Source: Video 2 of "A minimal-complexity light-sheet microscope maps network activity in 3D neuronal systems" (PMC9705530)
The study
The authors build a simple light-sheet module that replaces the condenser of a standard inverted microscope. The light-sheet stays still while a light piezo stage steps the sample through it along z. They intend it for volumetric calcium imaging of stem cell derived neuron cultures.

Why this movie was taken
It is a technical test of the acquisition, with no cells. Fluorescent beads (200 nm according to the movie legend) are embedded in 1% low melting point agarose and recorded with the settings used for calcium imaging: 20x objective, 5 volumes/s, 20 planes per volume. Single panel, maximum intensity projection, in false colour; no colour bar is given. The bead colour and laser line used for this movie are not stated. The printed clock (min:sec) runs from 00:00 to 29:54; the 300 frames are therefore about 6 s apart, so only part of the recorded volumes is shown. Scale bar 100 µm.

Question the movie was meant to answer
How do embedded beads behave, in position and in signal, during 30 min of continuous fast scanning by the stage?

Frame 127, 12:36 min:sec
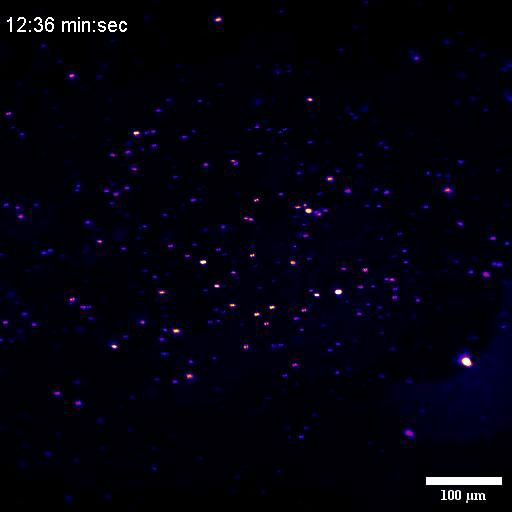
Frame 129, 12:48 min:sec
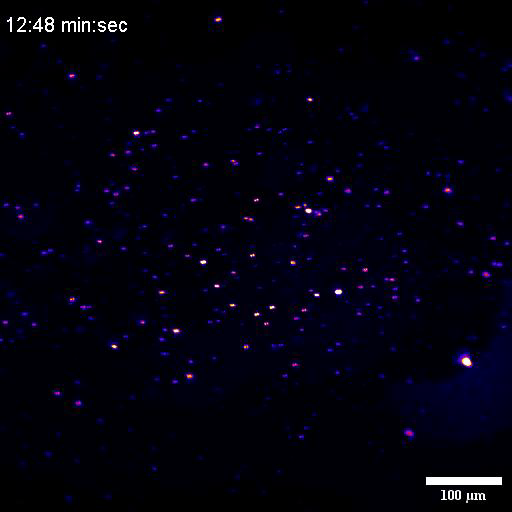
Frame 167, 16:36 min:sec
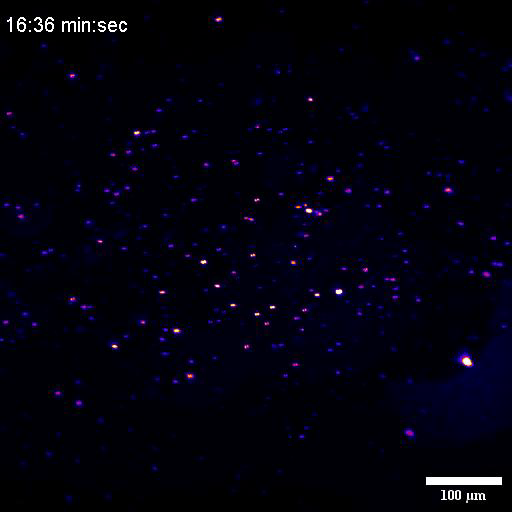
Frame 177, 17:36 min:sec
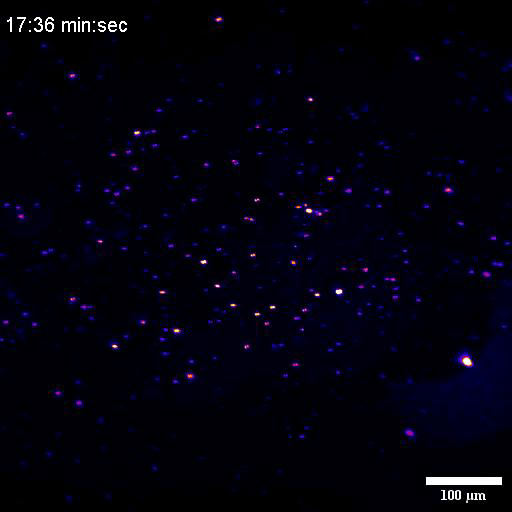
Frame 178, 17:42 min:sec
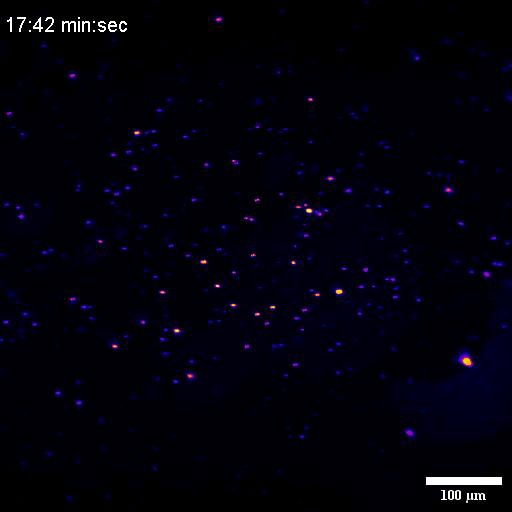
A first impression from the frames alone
All beads dim together four times, about five minutes apart, and recover within seconds. Seen: beads across the field dim together from about 12:36, 17:42, 23:00 and 28:06, by between about a seventh and more than four fifths. They stay in place and compact, and recover within 24 s. The onsets are 5 min 6 s, 5 min 18 s and 5 min 6 s apart. Established: bleached dye does not return in every bead within 6 s. Inference: excitation or detection falls for a moment on a slow cycle, such as laser regulation, room temperature cycling or an acquisition routine. The background mentions no such event. In neurons it could pass for a synchronous calcium change.

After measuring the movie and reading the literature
Bead microscope signal briefly faded four times
In one 30-minute test film of fluorescent beads with no cells, nearly all measured beads faded and recovered together four times about five minutes apart, most likely because less laser light reached the sample for a moment, a known kind of instrument fault that the paper does not mention.

There is no biology here: beads in agarose were filmed to test a scanning stage. What can be settled is whether the shared dimming is real in the published frames. What cannot be settled is its cause: no power log, raw volumes or stage-stopped run is public.

Evidence against a simple cause comes first. In the deep dips the haze falls less than the beads (0.58 against 0.19 at frame 179), and at the start of the movie the haze is as low as in the deepest dip while beads are at 0.75. One dimming factor therefore does not fit every region, though the display scale near black is unknown. The bead image is also wider in the deepest dip, partly as dim control beads are. In shallow dips not every bead passes threshold: 104 of 127 at frame 282.

The dimming itself is clear. The field signal, steady to 0.24%, falls at frames 127-128, 178-181, 231-232 and 282. In the two deep events 160 of 160 and 149 of 149 measurable beads dim; 91 of 119 beads measurable throughout dim in all four events and 116 in at least three. Approximate bead depths are 0.77, 0.19, 0.44 and 0.87 of neighbouring frames, against 1.00 in controls. There is no gradient and no shift. Signals resume their trend to within 2%.

This fits a brief loss of excitation better than stage, focus, camera, export or bead chemistry, at about 75%. That is inference. The setup uses fibre-coupled lasers and an acousto-optic modulator, but no component can be singled out.

The rhythm is weaker than the dips. Three intervals of 310, 313 and 303 s are unlikely by chance (p about 0.0002, post hoc), but the two earlier dips they predict are absent, although 2% dips would have been found in 80 of 80 trials. Sampling every 6 s could also alias a faster dropout. The only other movie shows no dip, but lasts 195 s.

The paper uses this movie for streaming capacity and lateral movement. None of its five main figures plots bead signal over time, nor do the supplement legends describe it; the supplementary images were not viewed. The nearest paper opened, PMC9526251, reports cycle-like laser power changes from fibre polarisation and room temperature; PMC6438524 reports small periodic 561 nm changes. What is left is four dips in one movie. I class them as a probable instrument artefact of low interest.

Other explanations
1. Sheet thickening or z displacement, defocus, or stage shift: about 9%. For: diffuse haze falls less than focused beads, and the f179-180 bead image is wider. Against: widths in the three other events change by about 9% or less, no gradient, no lateral shift, dark background falls too. 2. Camera exposure or laser-gate mistiming (camera triggers Arduino 1, which sets laser power): about 8%. For: affects the whole field. Against: no row or |row-centre| dependence. A uniform exposure change is not excluded. 3. Export or display artefact: about 6%. For: only a coloured, projected, time-sampled export is available, and regions do not scale by one factor. Against: graded depths; every measurable bead is affected in the deep events, while lost planes should spare some. 4. Bubble or particle in the beam: about 1%; a localised shadow is not seen, a full-beam block is possible but would not recur regularly. 5. Bead photophysics or bleaching: about 1%; near-complete recovery in 6-12 s and haze also dims. Separate from cause: a fast periodic dropout sampled every 6 s could alias to a 5-min rhythm; not testable here.

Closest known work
PMC9526251 (opened in passages), nearest: in 49 lasers some show cycle-like power fluctuations traced to fibre polarisation and room temperature, with long warm-ups. Same: recurring illumination change in a fibre-coupled laser microscope. Differs: power-meter data, mid-term sampling every 30 s. PMC6438524 (opened in passages): small periodic 561 nm DPSS fluctuations, presumably room temperature. Same kind; differs in amplitude and confocal use. PMC9705530 (source, opened): holds the movie, no mention of dips. Left as new: only the description of four brief dips of about 13-81% in this one movie. Titles and openings from the searches showed no report of them.

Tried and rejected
Nearest-RGB colour inversion fitted badly (median residual 38) and no matplotlib map fitted; those numbers were dropped for a luma-weighted Fire inversion, still an assumption. Duplicate frames: none. Earlier dips at f76 and f25: none; the field test sees 2% dips in 80/80 trials. Gradient and brightness tests: none found. My earlier reading of the start-up rise (0.66-0.69 of plateau, tau about 70 s) as support for a laser cause is withdrawn: its haze-to-bead ratio differs from the dips, although 144/164 beads were dimmer at f1 than at f30 and no x or y gradient was found. Per-bead scatter (5-95% 0.61-0.94 at f128) is wider than in nulls and its rank correlation between events ranges from -0.43 to 0.84; some is colour-table plateau, the rest unexplained. A pause of bleaching within a dip is too short to resolve; the across-dip trend test found steps of at most 1.6%.

